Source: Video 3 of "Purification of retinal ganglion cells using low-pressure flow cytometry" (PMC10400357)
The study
The authors isolate retinal ganglion cells (RGCs) from postnatal day 2 Sprague Dawley rats by Thy-1 immunopanning or by low-pressure fluorescence cell sorting, and compare purity, survival, neurite outgrowth and calcium signals of the cells in culture.

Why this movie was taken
It is one of four sample calcium recordings, covering both isolation methods and two stimuli, 100 mM potassium chloride or 50 µM glutamate (final), added by hand pipette. The file does not say which method or stimulus this one shows. Living RGCs, 7 days on poly-D-lysine and laminin, are loaded with the calcium dye FLIPR Calcium 5 (brighter when intracellular calcium rises) and filmed by widefield fluorescence with a 10x objective. Single panel; the colours appear to be an intensity display (dark blue low, green to yellow-white high). 301 frames. The methods give 100 s of baseline and 200 s after the stimulus, the legends 60 s of baseline; no clock or scale bar is printed.

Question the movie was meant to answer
Does dye fluorescence change in the cells during the recording, and if so when, where, and in which cells?

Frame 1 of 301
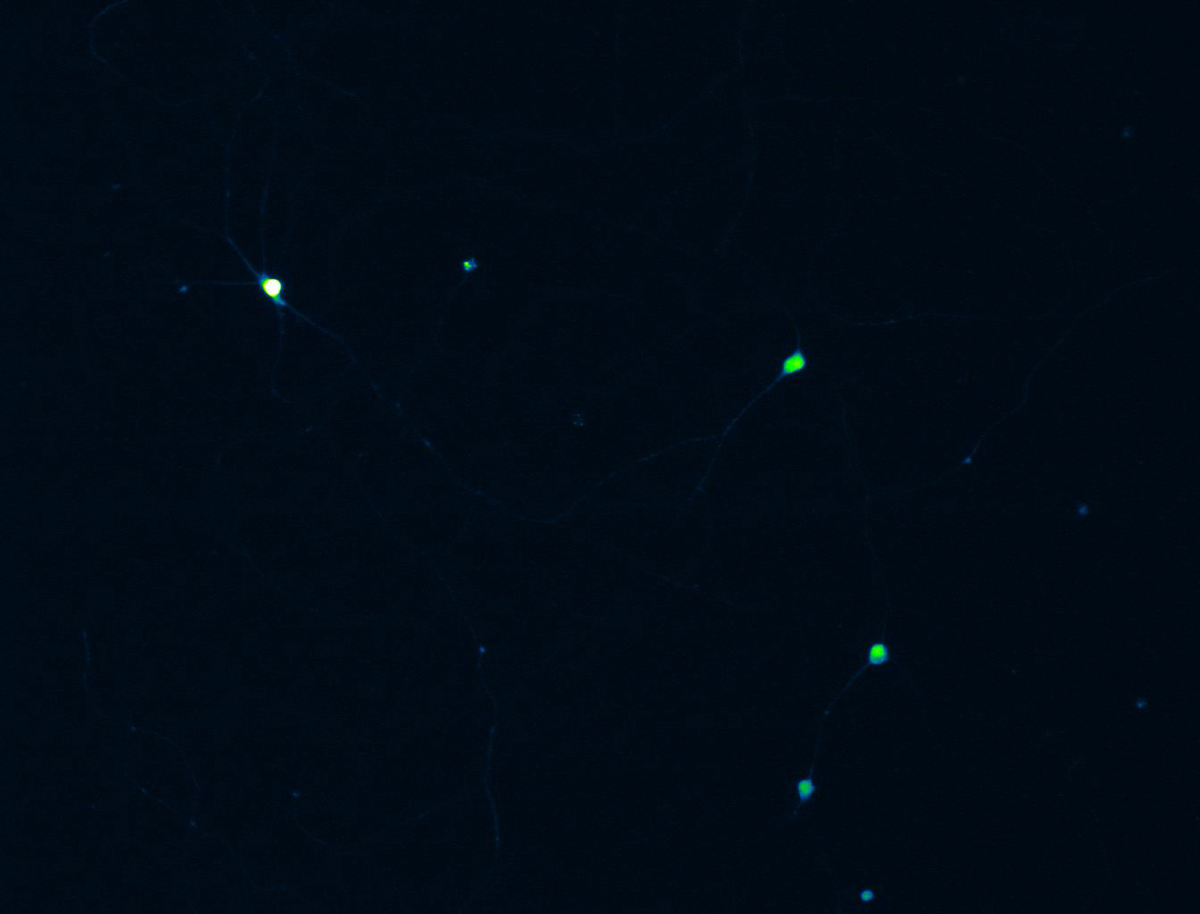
These are isolated retinal ganglion cells, the neurons whose axons form the optic nerve, and after a week on laminin they are sparse but have regrown neurites. The frame shows four clear cell bodies: one with several processes radiating from it and one long neurite, and three with one or two visible thin processes, two of them apparently joined by a neurite.

At rest, a neuron keeps cytosolic calcium near 100 nM by pumping it out or into the endoplasmic reticulum, against a roughly ten-thousand-fold gradient. High potassium would depolarise the membrane and open voltage-gated calcium channels; glutamate would open AMPA, kainate and NMDA receptors, with the resulting depolarisation recruiting the same channels. Either should raise dye fluorescence in live, excitable cells, and the rise alone may not tell the stimuli apart.

The cells are presumably still in baseline. The dye is retained in cell bodies and faintly in neurites, which suggests intact membranes. The multipolar cell is already near the top of the display, which could mean higher resting calcium, spontaneous activity, or simply more dye or a thicker soma; a further rise there might be hidden by saturation. The small round spots without neurites are probably dead cells or fragments, useful as non-responding comparisons.

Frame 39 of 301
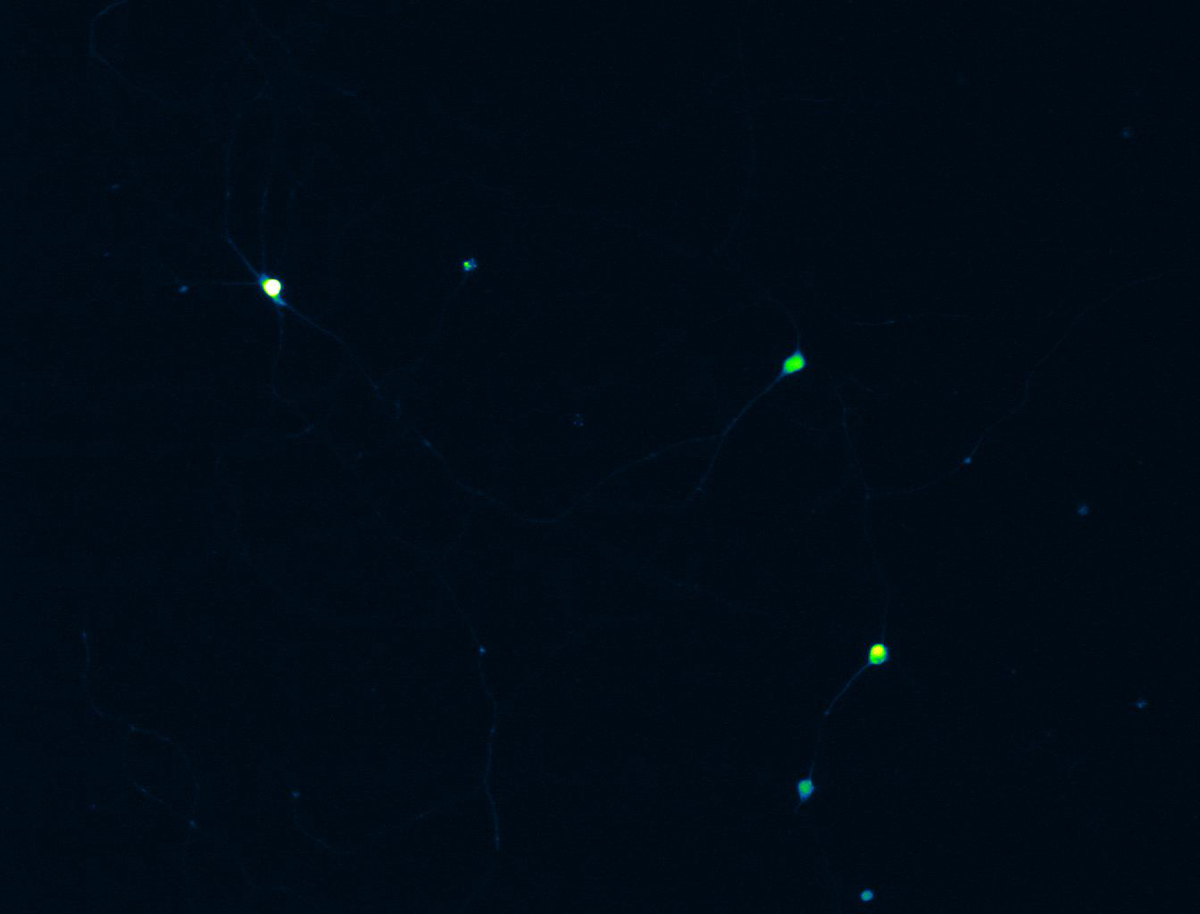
One retinal ganglion cell, the brighter soma of the apparently joined pair, is raising its cytosolic calcium on its own. Its dye signal stays near the starting level through about frame 29, makes a small step that peaks near frame 32, dips, then climbs higher to a peak at frame 39. Its dimmer partner and the spots without neurites stay flat, and the multipolar cell's core remains saturated, so it cannot be judged. The other neurite-bearing soma, outside the pair, waxes and wanes weakly: it is slightly raised before about frame 20, lowest near frame 29 and edging up again by frame 39.

A stimulus reaching the whole dish should engage most healthy cells, so a clear rise in one cell points to spontaneous activity. If 301 frames span the stated 300 s, this is about 38 s, before either quoted addition time. A calcium rise from one action potential peaks within milliseconds, so this slower, stepped climb probably reflects bursts of spikes adding calcium through voltage-gated channels, or release from the endoplasmic reticulum. The neurite joining the pair brightens in step with the active soma, so it probably carries that cell's activity, yet the partner's silence gives no evidence of synaptic drive.

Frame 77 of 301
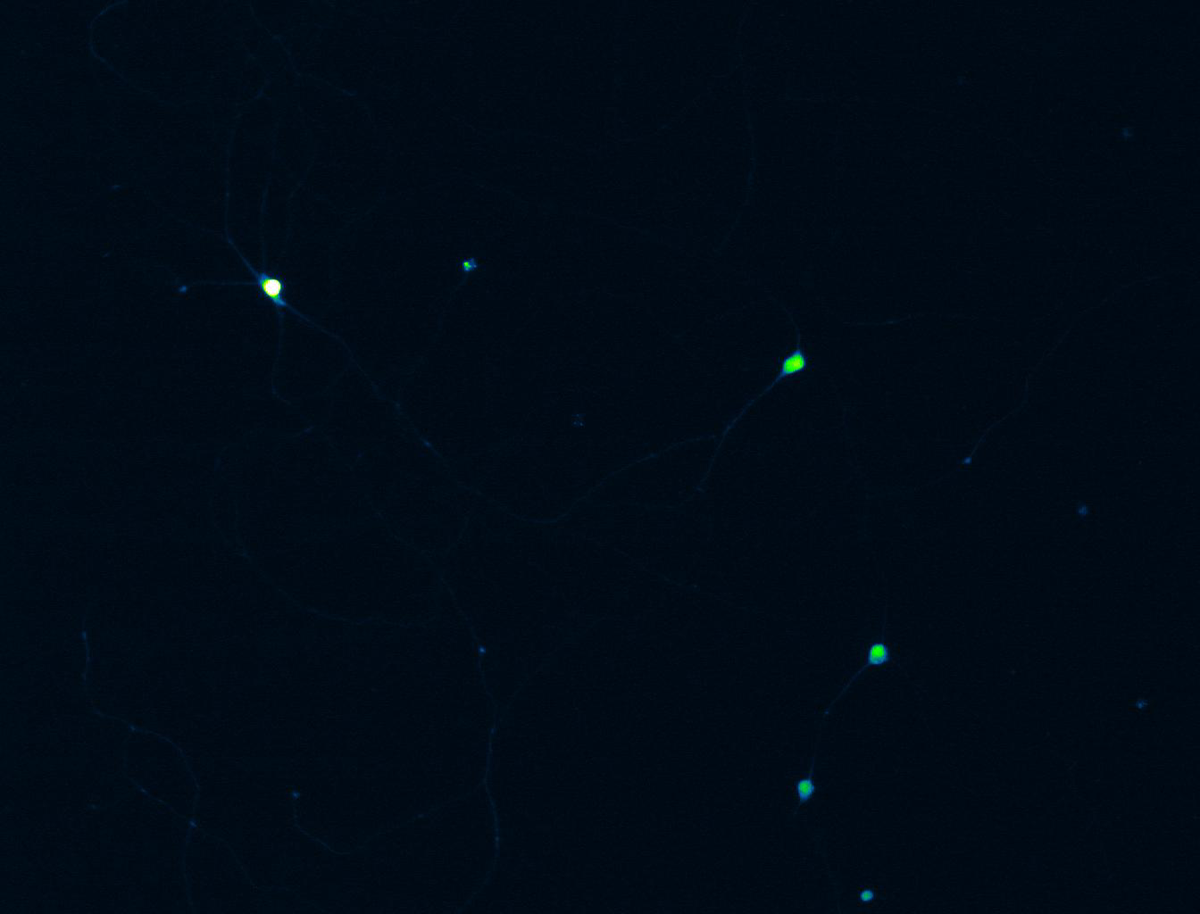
The spontaneously active ganglion cell has cleared its calcium load. Its soma falls from frame 39, is back near its starting signal by about frame 52 and stays there through frame 77. This full recovery argues for a living neuron with working calcium control rather than a leaking or dying one. Plasma-membrane pumps, sodium-calcium exchange and uptake into the endoplasmic reticulum probably did the clearing, over roughly ten seconds if the recording runs at about one frame per second.

The other cells are not silent. The active cell's partner makes two small, abrupt rises at frames 56 and 59 and decays by about frame 66, while the active cell stays at rest. The soma outside the pair peaks weakly near frame 40, falls to a minimum near frame 50, then drifts up to a broader peak near frame 71 that has partly subsided by frame 77. These look like weak spontaneous firing in each cell on its own schedule. The partner's rise comes only after the active cell has recovered, which argues against direct synaptic drive between the pair.

No shared, lasting response appears around frame 60, which, at that frame rate, fits the 100 s baseline better than the 60 s one.

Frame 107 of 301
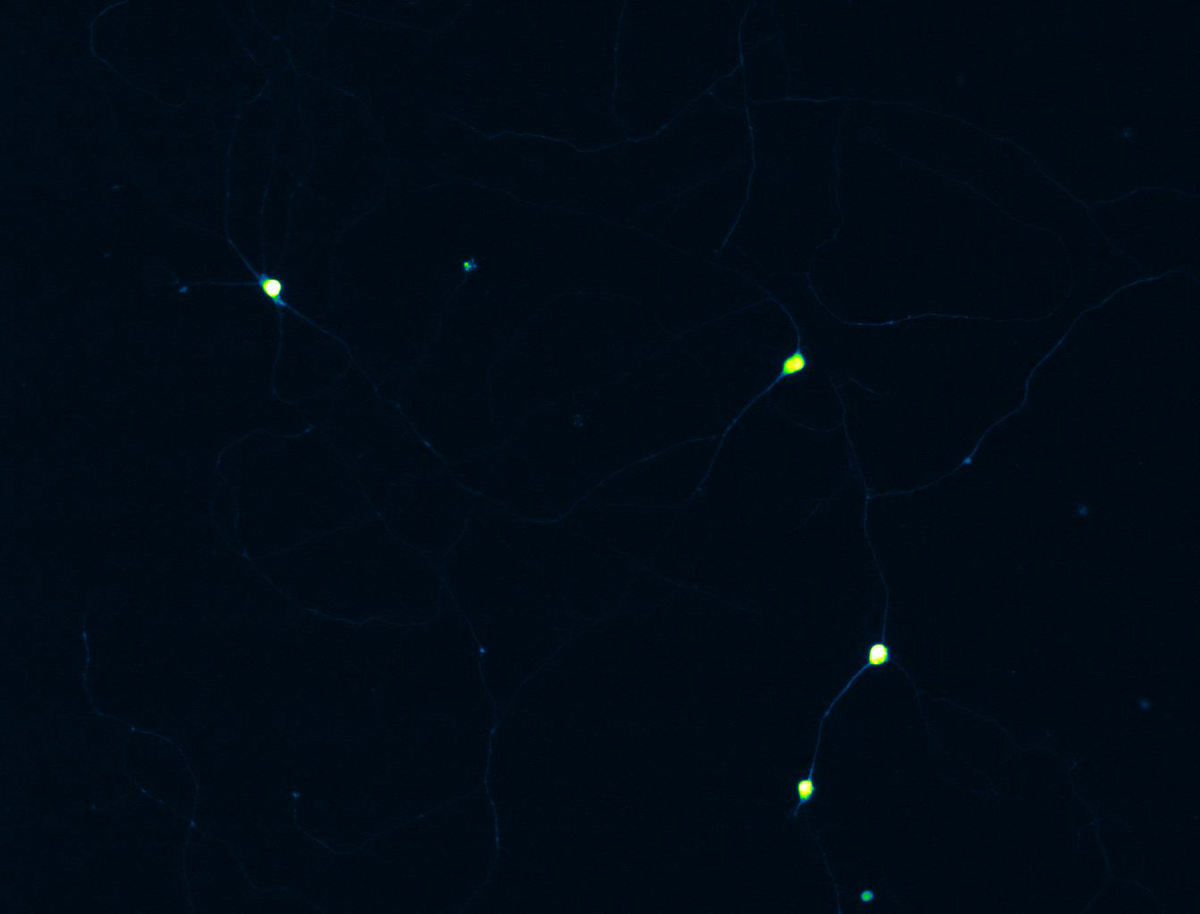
The ganglion cells now take up calcium together, the first shared response of the recording. The partner of the spontaneously active cell and the neurite-bearing soma outside the pair are near baseline at frame 105, begin to rise at frame 106 and are much brighter by frame 107, while the active cell begins to saturate. Neurites across much of the field brighten too, including some with no soma in view; they were already there and are not newly grown.

This onset fits stimulus addition after the 100 s baseline at about one frame per second. Depolarisation by potassium or by glutamate receptors probably opened voltage-gated calcium channels in somata and neurites alike; in rat retina, depolarisation-evoked calcium signals use L-, N-, P/Q- and T-type channels in ganglion cell bodies but only L-type channels in their axons (PMC3885580). Near-simultaneous onset favours a bath stimulus over cell-to-cell spread, but does not identify it.

Before this, the active cell jumped abruptly at frame 90, peaked at 91, decayed over several frames and jumped again at 102, as renewed bursts of spikes would do. Its partner made small rises of its own at frames 82 and 100, and the soma outside the pair kept fluctuating. The neurite-free spot near the multipolar cell dims rather than brightens, arguing against a general illumination increase; the round body near the pair rises slightly, so it may not be dead. The multipolar soma remains unreadable.

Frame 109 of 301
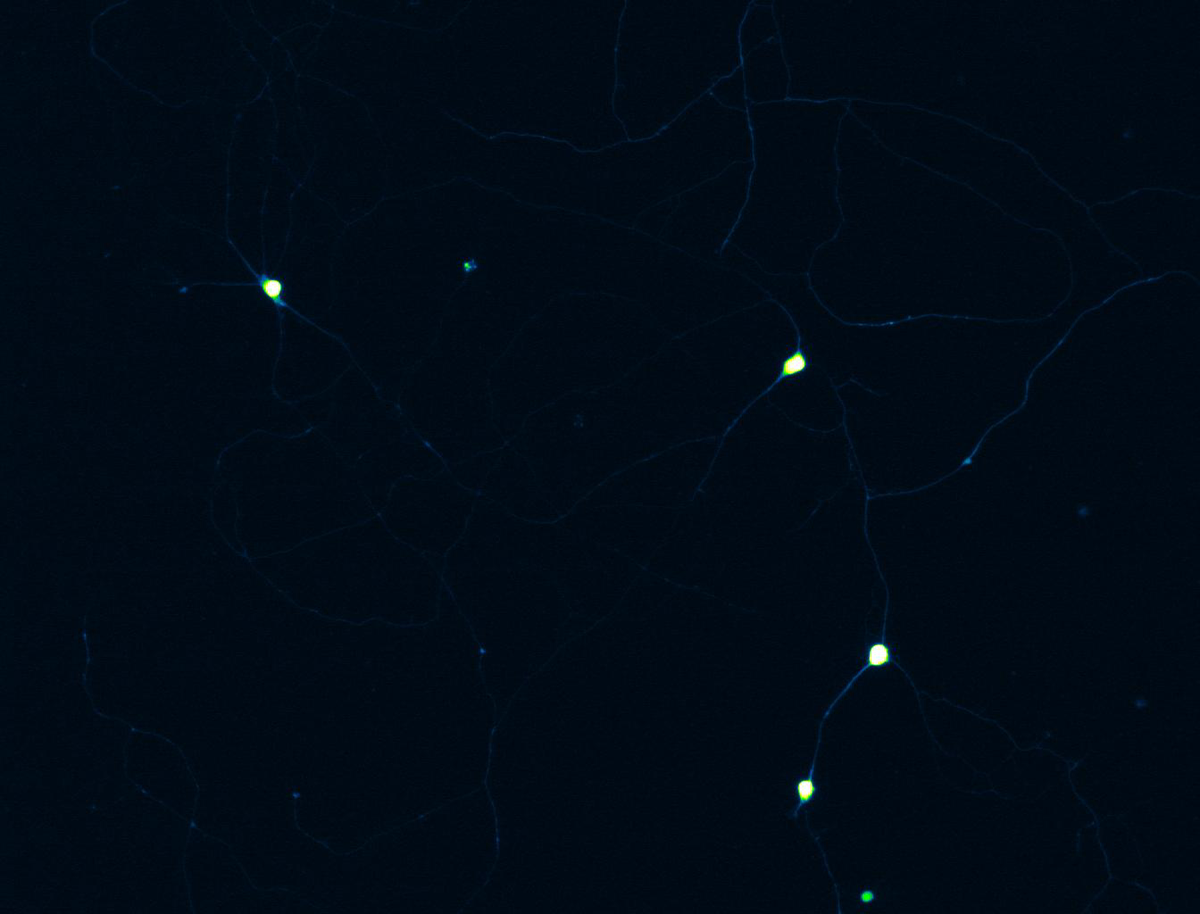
Calcium entry is still outrunning clearance in the responding ganglion cells. Over these two frames, about two seconds at the assumed rate, the active cell's partner and the soma outside the pair climb until their cores saturate, joining the active cell. From here, their peaks and any differences between them cannot be read in those cores. A rise sustained over several frames suggests maintained depolarisation, with channels open longer than in a single spike.

The neurites still report below saturation, and they keep brightening: the active cell's fine distal branches and a looping neurite beyond the soma outside the pair become clear. Thin processes have much membrane per volume, so local channels probably load them directly, although spikes travelling from the soma could contribute. These processes rise together to within a frame or two, but the multipolar cell lags: its long neurite has gained only a little by frame 109, and the line beyond it hardly at all. Stimulus mixing from one side of the dish, or fewer channels in that cell, could explain this.

The round body near the pair rises again, strengthening the case that it is a living cell, though calcium leaking into a damaged one would look similar. The spot near the multipolar cell still shows no rise.

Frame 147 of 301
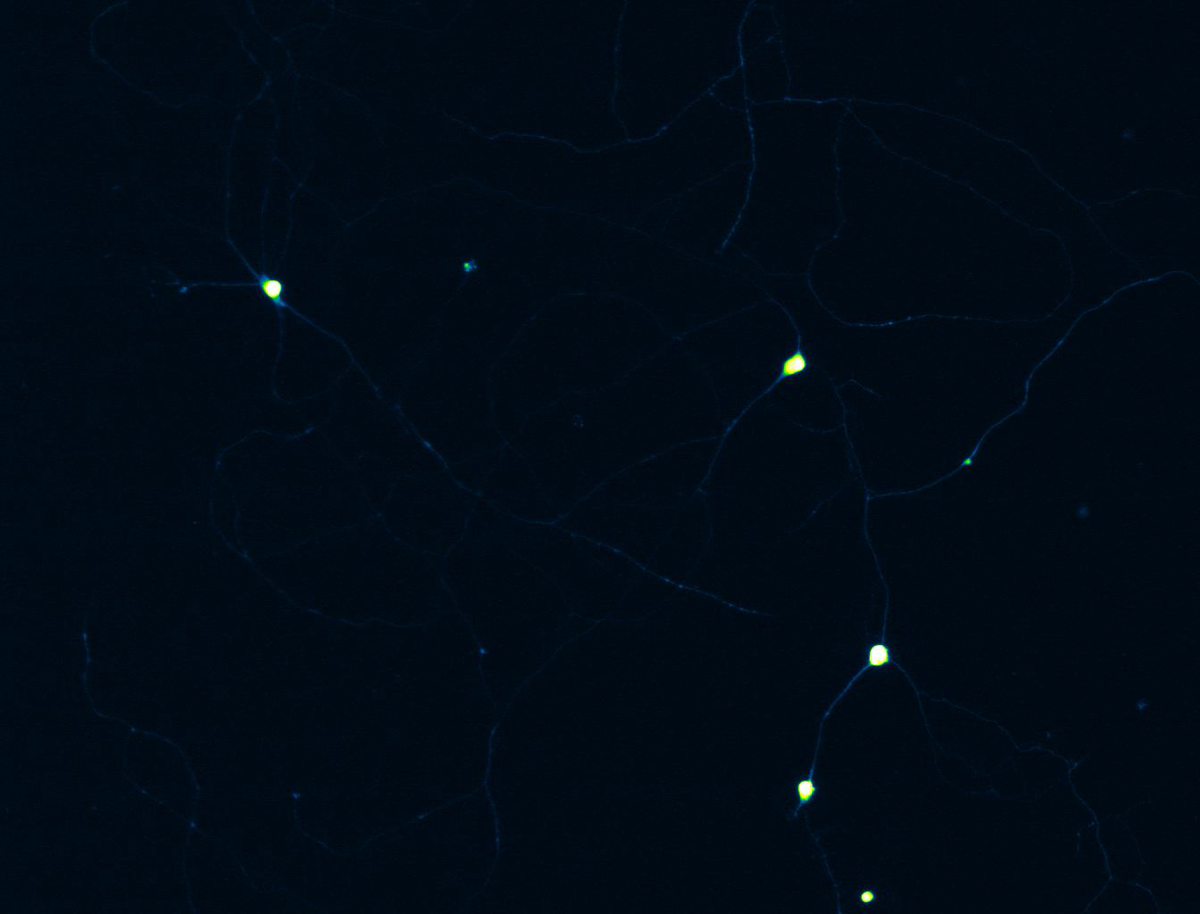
The responding ganglion cells reach their peak near frame 112 and then begin a slow decline, still far above baseline about 40 s after onset at the assumed rate. The soma outside the pair falls most clearly and its saturated core shrinks; the joined pair starts down too, though saturation hides much of their change. The looping neurite and the active cell's distal branches peak near frames 111 to 112 and lose signal by frame 147. Clearance there probably now exceeds entry, as voltage-gated channels or glutamate receptors inactivate or desensitise. Lingering high potassium or glutamate could explain the incomplete recovery.

The multipolar cell finally gives a readable sign. Its processes brighten later and more slowly, levelling near frames 116 to 120, and a distal continuation passes half its rise only near frame 113 and is still climbing at frame 147. The cell probably responds too, although the continuation's owner is uncertain. Growth could not span that distance this quickly.

A swelling on the active cell's neurite also brightens by frame 115 and stays bright, perhaps a varicosity where channels or calcium stores concentrate. The round body near the pair climbs far more slowly than the neurons, approaching a plateau only near frame 130, and does not recover, so slow living response and leak remain unresolved. The spot near the multipolar cell still does not rise.

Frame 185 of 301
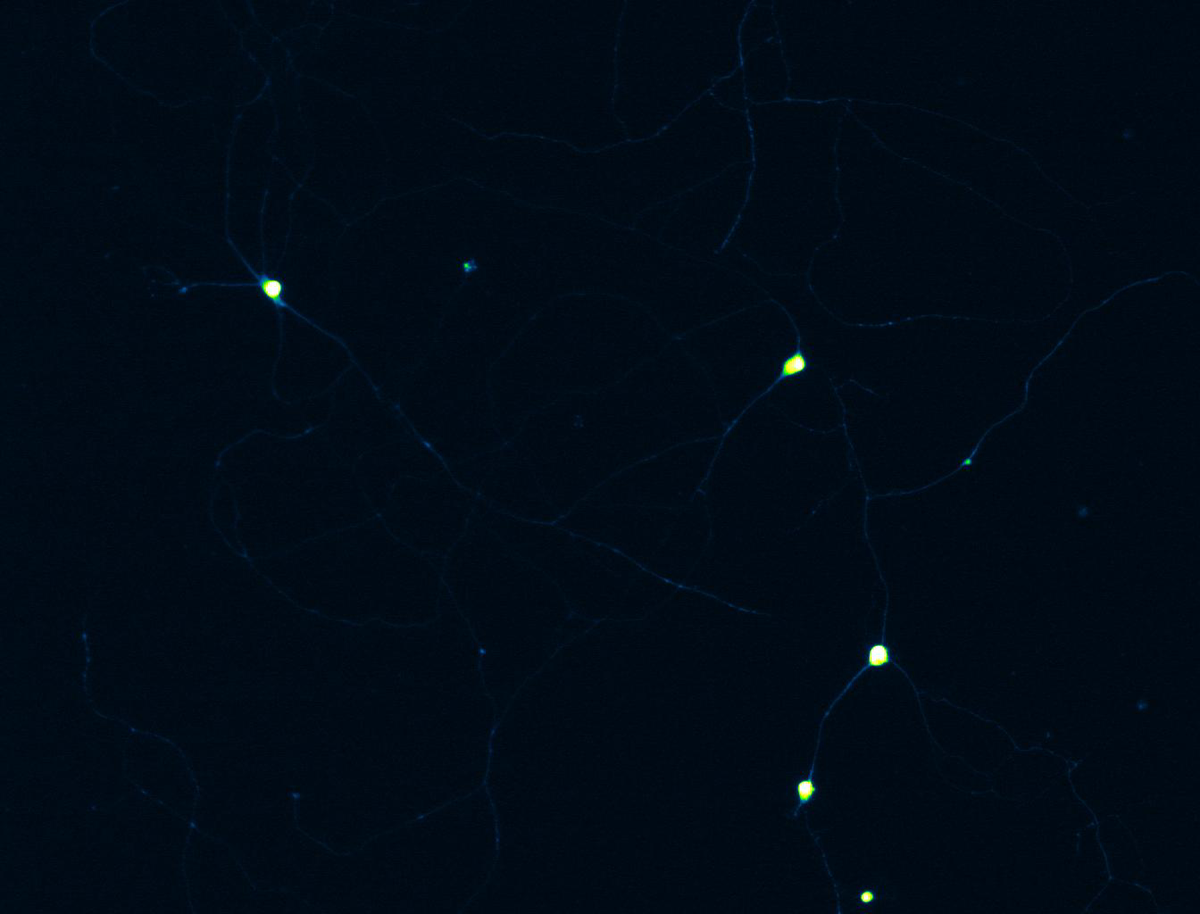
The ganglion cells stay in a high but slowly declining calcium state. All four neurite-bearing somata remain bright through frame 185, roughly 80 s after the shared onset at the assumed rate, yet the saturated cores of the joined pair and of the soma outside it keep shrinking, and the looping neurite and the active cell's distal process fade clearly. The swelling on that process dims a little before levelling. The neurite-free spot loses little signal over the same time, so bleaching alone is unlikely to explain the fall. The multipolar cell's processes do not share it: they hold or gain slightly, and the distal continuation peaks only near frame 168. Clearance therefore seems to differ between cells.

The active cell cleared its earlier spontaneous rise within about 20 frames, so this much longer elevation probably reflects continuing entry from a stimulus still in the bath, perhaps through slowly inactivating L-type channels or NMDA receptors. Slow calcium release from loaded mitochondria could also prolong it.

The neurites do not retract, but the looping neurite and neighbouring processes without a soma in view are becoming grainier, as the stretches between their bright points dim more than the points do. Early beading, or dye and calcium held in mitochondria, could look like this. The round body near the pair declines only slightly, leaving its status unresolved.

